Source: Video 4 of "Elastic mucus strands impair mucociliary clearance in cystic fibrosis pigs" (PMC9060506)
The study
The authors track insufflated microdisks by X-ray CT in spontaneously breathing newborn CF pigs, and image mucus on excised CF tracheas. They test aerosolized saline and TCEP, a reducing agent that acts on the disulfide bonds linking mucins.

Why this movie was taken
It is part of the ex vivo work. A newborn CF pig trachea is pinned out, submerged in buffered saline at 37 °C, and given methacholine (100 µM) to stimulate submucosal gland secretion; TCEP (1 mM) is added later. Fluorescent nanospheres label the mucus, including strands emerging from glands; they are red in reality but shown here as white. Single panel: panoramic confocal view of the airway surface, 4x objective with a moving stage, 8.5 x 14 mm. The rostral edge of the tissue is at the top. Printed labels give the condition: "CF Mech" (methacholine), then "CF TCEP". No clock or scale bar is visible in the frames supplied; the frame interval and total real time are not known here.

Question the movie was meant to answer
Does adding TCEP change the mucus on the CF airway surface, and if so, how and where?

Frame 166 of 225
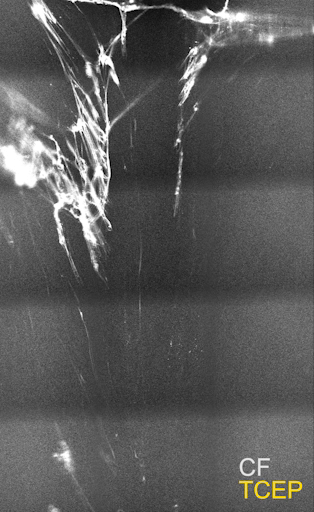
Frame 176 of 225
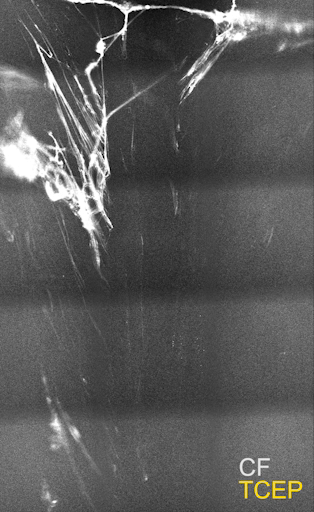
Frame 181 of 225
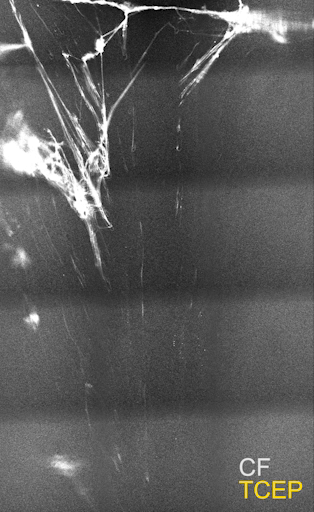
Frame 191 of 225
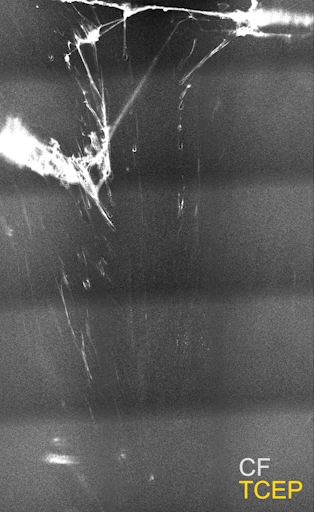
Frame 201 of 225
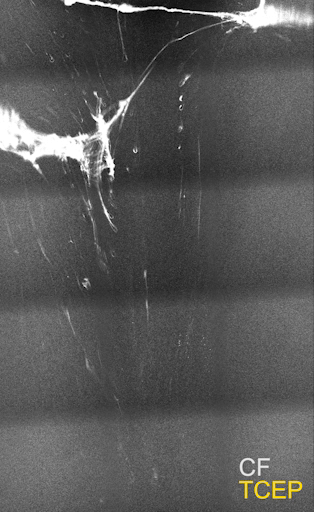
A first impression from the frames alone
An emptied anchor site lights up again as a small horseshoe. The long midline-side strand loses its caudal length by 166 and leaves only faint threads. By 189 a compact U, closed caudally and open rostrally, is visible close to where its tip lay before TCEP. It then stays fixed through 221 while nearby mucus is swept away. This suggests that a gland duct or surface anchor keeps holding or releasing mucin after the strand breaks, so TCEP may remove the strand but spare its source. Shielding inside the duct, fresh secretion and late nanosphere labelling could all explain it. The duct itself is not resolved.

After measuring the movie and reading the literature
Mucus stub stays after its strand breaks
After a reducing drug breaks a long mucus strand on one cystic fibrosis pig windpipe, a tiny U-shaped bit of mucus stays almost fixed near where the strand had ended, much like the strand fragments the authors already picture and describe as held at gland ducts.

Glands in the pig airway wall extrude mucus as strands, which cilia pull toward the larynx. In cystic fibrosis these strands resist breaking free. TCEP cuts the bonds between mucins, and this movie shows a dense mat of strands clearing after it is added. Does a small horseshoe left behind mark a gland still holding or releasing mucus?

Three tests cannot be run: there is no duct stain, no second bead colour and no other TCEP confocal movie. A fourth went against the reading: this loop lies 7-9 px, about 200-250 µm, from the nearest early strand end, and 16-26% of random points fall that close to some end.

The horseshoe itself is real: one loop, in one trachea, bright in 8 of 8 distinct pictures from frame 186 on. It drifts about 4 px, roughly like a neighbouring loop, so it behaves as attached to tissue. Its hollow is at the resolution limit and may be exaggerated by sharpening.

The site was not emptied and then lit again. A thin thread with a faint loop is there from 171 to 181. The U brightens over several pictures, with steps larger than any in four control columns. How it formed is untested. At 186 the thread just rostral dims while the U gains, as a snapping or recoiling thread would do, but one of four control columns dims more, and the total along the axis later rises. Growth after 186 is not special to this loop either: it rises 1.32-fold, while 14 of 23 uncovered spots rise more than 1.2-fold (median 1.40; the spots were picked late, which favours growth). So neither recoil nor fresh secretion is shown.

The best explanation is a proximal strand fragment left at its attachment, probably a gland duct, at about 70%. The group evidence is moderate: 25 late peaks lie nearer early strand ends than chance at 2 of 3 thresholds. Debris caught on a surface anchor remains possible, and work on pigs proposes such anchoring. Video 3 shows recoil without TCEP, so it is no test of this finding.

The paper already reports the general result. The Video 4 legend says proximal fragments are retained at gland ducts, the text says strands break close to duct openings, and Figure 4B shows the same field with three arrows reading 'Retained Proximal Fragments'; this horseshoe is visible there without an arrow. What is left as new is the timing of one unarrowed loop. Whether a stub keeps receiving mucin after breakage needs a second bead colour added after TCEP.

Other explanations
(1) Fresh secretion or new bead binding contributes (may coexist): about 40%, not testable here. For: U-row signal rises over several steps and axis total ends higher. Against: thread precedes it; after 186 its 1.32-fold growth is no more than the median 1.40 of 23 uncovered peaks.
(2) Unrelated debris or a drifting fragment caught on a surface anchor: about 20%. For: 7-9 px offset, 16-26% of random points as close; surface anchoring of bundles is proposed in piglets. Against: thread and faint loop at the site beforehand; late peaks as a group favour early tips at 2 of 3 thresholds.
(3) Stitching, display or noise: under 5% for the U itself; seen in 8 of 8 pictures, away from the frame-131 tile jump. Sharpening may exaggerate the hollow. Focus or display gain may explain later growth.
(4) Recoil or compaction of the last thread into the U (a mechanism within the best explanation): open, about 50%; one step only, controls mixed.

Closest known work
Nearest: PMC9060506 (source; opened): retained proximal fragments, same field. Left as new: only the timing of one unarrowed loop. PMC5596833 (opened, passages): piglet bundles emerge from gland openings and appear held at several surface sites by MUC5AC; no TCEP break in the passages read. PMC10661087 (opened, passages): model of bundles pinned by goblet-cell threads; no reducing agent in the passages read. PMC13345036 (opened, passages): CF strands fail to break from gland ducts; no reducing agent in the passages read. PMC4346163 (Hoegger 2014): tried, not in the open collection.

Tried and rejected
Claim that the U is the collapsed thread with conserved signal: withdrawn as shown, because 1 of 4 control columns lost more at the same step and the axis total later rises. Growth after 186 as a sign of secretion: not specific, 14 of 23 uncovered late peaks rise more than 1.2-fold. Exact coincidence with the old tip: not supported for this loop. Re-lighting of an emptied site: rejected. Whole-frame registration was not usable at the frame-131 tile jump, so drift is from local templates and approximate. A second dot near the neighbouring short strand flickers and fades after 206, so was not counted. Five searches returned no closer case.

